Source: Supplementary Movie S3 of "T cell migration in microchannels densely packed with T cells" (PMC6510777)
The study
The authors fill narrow PDMS microchannels (4 µm high, 15 to 80 µm wide, coated with ICAM-1) with activated mouse T cells (DO11.10 T cell receptor transgenic) at high density, to model crowded lymphoid organs. They ask how channel width and the tonicity of the medium affect the cells' shape and movement.

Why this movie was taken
It is the control, in normal culture medium (280 mOsmol), for a comparison with hypotonic and hypertonic media. The channel is 60 µm wide. About 5% of the T cells carry the cytoplasmic dye CellTrace Far Red (shown in grey) so that single cells can be followed; the unlabelled neighbours that pack the channel are not visible, nor are the channel walls marked. Single panel, widefield fluorescence, 40x objective. Frames are 5 s apart; the printed clock (mm:ss) runs from 00:00 to 03:00. Scale bar 10 µm.

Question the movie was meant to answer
What do the outline, area and position of a single T cell do over time among densely packed T cells in normal medium?

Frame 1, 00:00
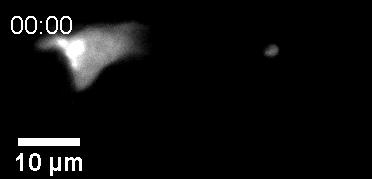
The T cells in this channel are packed into a 4 µm-high space. An activated T cell normally crawls by polymerising actin at a broad front and contracting actomyosin at its rear, while its integrin LFA-1 can grip the ICAM-1 coating. In a crowd it must also push into gaps between neighbours, so its outline reflects both its own cytoskeleton and the cells pressing on it. This 280 mOsmol control sets the baseline of shape, area and movement against which swelling or shrinking by altered tonicity can be judged.

The one large labelled cell is already strongly deformed, about 18 µm long and 11 µm across, with pointed corners and concave flanks. Unlabelled neighbours probably indent those flanks, though the dye cannot show them. CellTrace fills the cell unevenly: the brightest mass sits near one end, where a narrow process extends beyond it, and the opposite end is broad and fades out. That resembles a polarised T cell with organelle-rich, thicker cytoplasm toward a uropod and a thin leading lamella, but one frame cannot establish direction. The separate labelled body, about 2.4 µm wide, is too small for a whole spread T cell; it is probably a cell fragment, or a small part of another cell.

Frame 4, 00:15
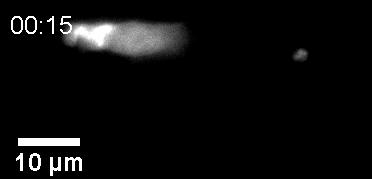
The T cell is moving broad end first and pulling in its side lobe, so it changes from a cornered shape to a slim, elongated one. Over 15 s the front gains about 7 µm and the rear 4 to 5 µm, so the cell stretches to roughly 20 µm. The lobe shrinks steadily and is gone by 00:15, leaving the cell only about 6 µm across. Its projected outline therefore shrinks, but this need not mean lost volume. Actomyosin contraction probably withdraws the lobe while neighbours press on it; its nearly straight opposite flank may lie against the wall or other cells.

The brightest cytoplasm trails, with the narrow process behind it, which supports the earlier reading of a uropod at the rear.

The small labelled body travels the same way, also 4 to 5 µm, at a steady rate. Crawling may thus account for only part of the displacement: the packed cells could be flowing together, or a crawling neighbour could be carrying this fragment. Stage drift is not excluded, but it cannot explain the reshaping.

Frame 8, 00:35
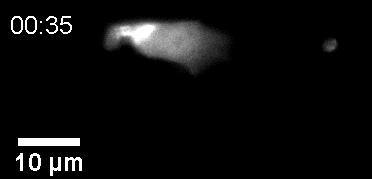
The T cell keeps crawling broad end first, with front and rear advancing slightly out of step. The front leads until about 00:25, stretching the cell from roughly 20 to 22 µm, then slows while the rear speeds up and shortens it again. Over 20 s each end gains 6 to 7 µm, about 20 µm/min, consistent with actin-driven protrusion followed by rear contraction.

From 00:25 the front also spreads sideways. A dim, probably thin, lamella becomes a pointed corner with a concave margin behind it, widening the front to 8 to 9 µm and enlarging the outline. The cell has probably found a gap between neighbours. Behind the body, the uropod thins into a bright neck and its tip bends, leaving a notch where an unseen neighbour may be pressing. The opposite flank stays straight and in place, as if sliding along a barrier.

The small body advances only about 5 µm and jumps roughly 2 µm sideways while that flank stays put, so stage drift or uniform flow cannot explain both movements.

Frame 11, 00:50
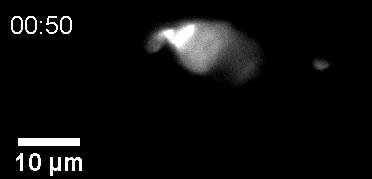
The T cell is turning its front away from the straight flank while its body catches up, becoming shorter and wider. The front advances about 5 µm at a fairly steady pace and swings sideways into a dim, rounded lobe. The rear gains 6 to 7 µm, about half of it in the last 5 s, probably as actomyosin contraction or release of LFA-1 grip frees the uropod. Length falls to about 19 µm and overall width rises to nearly 11 µm.

The earlier side corner barely advances; brighter, thicker cytoplasm moves up into it, rounding it into a bulge. This body, which may contain the nucleus, now stands out from the dim, thin front, with an indentation between them that may mark an unseen neighbour. The hooked uropod persists.

The small body now moves steadily sideways and about 1.5 µm backward, toward the oncoming cell. This argues against shared flow here; unlabelled neighbours are probably moving it separately.

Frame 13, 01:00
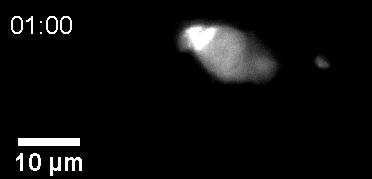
The T cell is gathering itself up: its rear advances twice as fast as its front, so it shortens from about 19 to 16 µm. The rear gains about 5 µm in two nearly equal steps and the front only 2 to 3 µm, consistent with actomyosin contraction hauling the rear forward while protrusion slows. The uropod's hook shortens, and its separate bright masses merge into one compact block against the body, probably organelle-rich cytoplasm being packed together.

The thick body follows the front away from the straight flank, taking over much of the dim lamella and filling the earlier indentation, so an unseen neighbour there has probably been pushed aside or moved. A faint ring about 6 µm across appears in the body and may outline the nucleus. The leading end brightens and narrows, suggesting thicker cytoplasm moving into it.

The small body shifts about 1 µm forward and returns, with no net advance, so the T cell closes in by its own progress, again arguing against shared flow.

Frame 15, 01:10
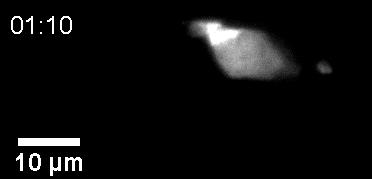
The T cell switches back from gathering in its rear to protruding, so it lengthens from about 16 to 18 µm. Both ends advance at first; then the front speeds up to roughly 2.3 µm in 5 s while the rear slows to less than 1 µm. The thick body fills the former front lobe, and a new dim, tapered tip extends beyond it, probably a thin actin-driven lamella entering a narrow gap.

The bright, probably organelle-rich mass moves about 3 µm forward with the body and becomes a wedge, while a dim tail lags behind it. The uropod's hook has straightened into this tail, which may still be held by LFA-1 or squeezed between neighbours. The flank away from the earlier straight one flattens, giving the body an angular outline that suggests packing against unseen cells. The possible nuclear ring is no longer distinct.

The small body shifts only about 1 µm, mostly sideways, so the T cell's own advance narrows the gap to about 2.5 µm.

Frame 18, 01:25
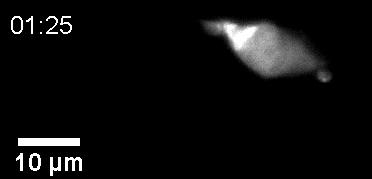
The T cell keeps crawling at a slower pace, and its rear lags again, so it stretches to about 20 µm. The front gains nearly 4 µm, fastest in the first 5 s, while the tail gains only 2 to 3 µm and slows with each step. The bright mass outruns the tail's tip, so the dim tail lengthens slightly. Lingering LFA-1 grip or squeezing between neighbours would both explain that drag.

The body goes from blunt to diamond-shaped: its flat flank becomes a corner, while a shoulder bulges on the other side, leaving a notch over the bright wedge. Unseen neighbours probably mould these facets as the thick body pushes past. Ahead of it, a broad, dim front tapers to a tip.

By 01:15 the tip reaches the small body with a thin, dim extension, and a faint bridge of dye joins them through 01:25. The small body rounds up, gains a faint rim and shifts about 1.3 µm sideways without net advance. The cell may be pushing it aside or sticking to it, though neighbours were already moving it. The body keeps its own rim, so nothing shows that the two fuse.

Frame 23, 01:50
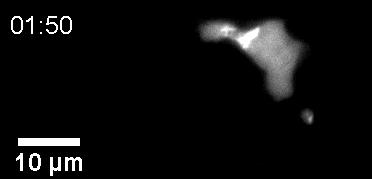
The T cell abandons its front and builds a new one at its flank, so it turns instead of advancing. The old front broadens into a blunt, dim lobe but stalls until about 01:40, then withdraws roughly 3 µm in two nearly equal steps. Meanwhile a bulge on the flank sharpens into a corner, then shoots out about 3 µm in the last 5 s as a blunt lobe 4 µm wide. The lobe is nearly as bright as the body, so thick cytoplasm fills it at once. Actin polymerisation, or contraction squeezing cytoplasm into a newly opened gap, could drive this. Concave flanks suggest that neighbours confine it.

The tail makes no headway, even slipping back nearly 1 µm, and swells into a bulb behind a bright neck, while the bright wedge narrows and splits. Some cytoplasm has probably been squeezed backward.

The small body moves away while the stalled tip cannot be pushing it, weakening that earlier suggestion. The faint bridge to the cell stretches thin at 01:35 and is gone by 01:40, so the contact was probably a temporary adhesion that parted as the body was carried off. It then jumps nearly 4 µm as the old front retreats, so an incoming neighbour may be displacing both.

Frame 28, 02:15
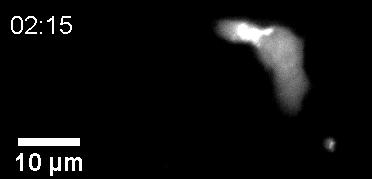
The T cell completes its turn, letting its old front go and then pulling up its rear, so it becomes a bent, two-armed cell. The former front corner withdraws another 1.5 µm and is smoothed away by 02:00. The new lobe gains about 1.7 µm in the first 5 s, then nearly stalls. Its end tapers and dims, suggesting a thinner lamella, perhaps stopped by neighbours. The tail stays put until about 02:00, then advances steadily, nearly 1 µm per 5 s, consistent with failing LFA-1 grip or renewed actomyosin contraction.

The two bright masses join across the neck by 02:00, and the larger share now sits in the thickened tail. Organelle-rich cytoplasm has probably been repacked into the uropod. The concave inner bend suggests the cell is wrapped around an unseen neighbour.

From 02:05 a low corner grows on the lobe's outer flank, a possible new protrusion or squeezed bulge.

The small body moves nearly 6 µm away in uneven steps, mostly after the lobe stalls, so neighbours probably carry it.

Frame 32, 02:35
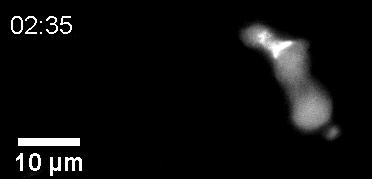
The T cell reorients its front again and pushes cytoplasm into it, ending up hourglass-shaped. The low corner on the lobe's outer flank proves to be the new leading edge: it shoots out about 3 µm by 02:20 while the old tip barely moves, making a blunt, angular front. Its advance then slows. By 02:30 the front brightens and rounds into a smooth bulb about 6 µm wide, while the region behind it dims and narrows to about 4 µm. This looks like cytoplasm squeezed by actomyosin contraction through a constriction between unseen neighbours into a roomier gap, though the nucleus could also be moving through.

The tail follows steadily, about 1 µm per 5 s, and the cell's bend opens. The bright mass in the tail shrinks and disperses, leaving a compact wedge at the neck, so the uropod packing was temporary.

The small body drifts nearly 2 µm toward the advancing bulb until they touch, so the T cell is not pushing it ahead.

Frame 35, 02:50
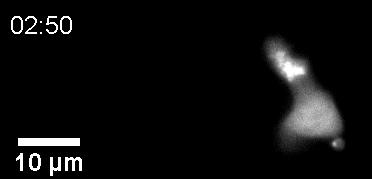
The T cell moves most of its contents through the narrow point and spreads its front on the far side, so the hourglass becomes a broad, triangular front with a slim tail. The waist stays within about 1 µm of its place while the cell slides through, supporting a gap between unseen neighbours rather than a constriction carried along by the cell. The segment behind it dims and thins to about 4 µm as the front grows. Either squeezed cytoplasm or the nucleus could explain this transfer.

The rear now advances about 1.5 µm per 5 s, faster than before, and the bright wedge keeps pace as a larger, compact block. This fits actomyosin contraction shortening the cell by about 2 µm. The front widens from about 7 to 10 µm, mostly from 02:40, extending a dim, probably thin lamella to one side while its opposite corner almost stalls by 02:45.

That corner presses against the small body until 02:45, when their outlines overlap. By 02:50 the body has shifted about 2 µm along the front and shows its own round rim again, though it still touches the cell, so they did not fuse.

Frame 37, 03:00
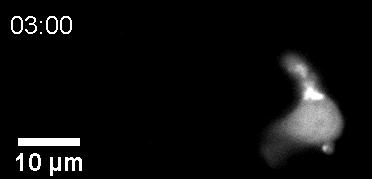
The T cell turns its front once more, toward the dim lamella's side, and draws its rear contents through the narrow point. The lamella extends about 3 µm into a curved arm, faster in the first 5 s, while the opposite front corner gains no ground and rounds off into a smooth flank.

The bright wedge moves about 5 µm, mostly by 02:55, stretching as it passes the waist. It then packs flat against the rounded body, leaving a dimmer mass in the tail. T cells often carry organelles just behind the nucleus, so the even, rounded body may contain the nucleus, though no ring shows it. The tail follows by 3 to 4 µm, consistent with continued actomyosin contraction.

The small body slides nearly 2 µm along the cell's edge, still distinct, so it may be carried by contact or by neighbours.

Over three minutes in normal medium, this cell keeps moving by repeatedly choosing new fronts, with large outline changes that need not mean volume changes.

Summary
This T cell crawls through a packed channel by pushing out a front, drawing its contents in and then hauling up its rear; actin protrusion and actomyosin contraction probably drive the cycle. From 00:00 to 00:35 it withdraws a side lobe, stretches and advances broad end first along a straight flank. That contact line stays within about 0.3 µm until 02:20, and a companion hypotonic-medium movie shows a cell against a similar faint straight line, so it is probably the channel wall. By 00:50 to 01:00 the front swings away from that flank and the rear catches up, shortening the cell to about 16 µm. It then re-extends to about 20 µm by 01:25. The front stalls until about 01:40 and withdraws, while a lobe bursts from the flank and becomes the new front by 01:50, leaving the cell bent at 02:15. From 02:20 it reorients again, moves its contents through a narrow waist and spreads a curved lamella by 03:00. Unseen neighbours probably set the gaps and facets. The brightest cytoplasm, probably organelle-rich, stays behind the main body throughout, so front and rear remain distinct through every turn.

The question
The movie answers partly. Outline and position are clear: the cell never settles into a stable shape, being cornered at 00:00, diamond-shaped at 01:25, bent at 02:15 and waisted at 03:00. Its body moves roughly 36 µm net, in three phases: about 20 µm/min until 01:25, almost no net progress until 02:10 while it builds a new front, then about 14 µm/min in the new direction. Area is less certain. The outline shrinks as the side lobe withdraws (00:00 to 00:15); counting the dim lamellae, it then varies between about 120 µm² when compact (01:05, 01:45) and 140 µm² when spread (00:50, 03:00). Leaving the dim edges out turns the late rise (02:30 to 03:00) into a fall, so that trend depends on the threshold, and area does not report volume. One cell, without visible neighbours, cannot show a tonicity effect.

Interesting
First, the cell turns by replacing a stalled front with a flank lobe (01:40 to 01:50). This could mean it tests gaps and takes the one that yields. The switch is clear; the cause is a guess. Imaging LifeAct in the cell with neighbours in a second dye would show whether actin or a gap comes first.

Second, the cell slides through a nearly stationary waist (02:30 to 03:00), its rounded body ahead of the bright wedge. The nucleus may pass first, with organelles following: fast amoeboid leukocytes usually carry the nucleus forward, but where even the largest pores block free passage they put it behind the centrosome and organelles (PMC12307229). I am fairly confident of the passage, less of the identities. Nuclear, centrosome and mitochondrial labels would settle them, and inhibiting myosin II would test whether contraction drives the transfer.

Third, the small body moves partly independently of the cell, even toward it. A faint bridge joins the two from 01:15 to 01:35 and is gone by 01:40; they meet again at 02:35 and are still touching at 03:00 without fusing. It may be a fragment that sticks briefly to cells and otherwise reports crowd motion, moderately likely. Tracking inert beads beside labelled neighbours would separate adhesion from crowd motion.

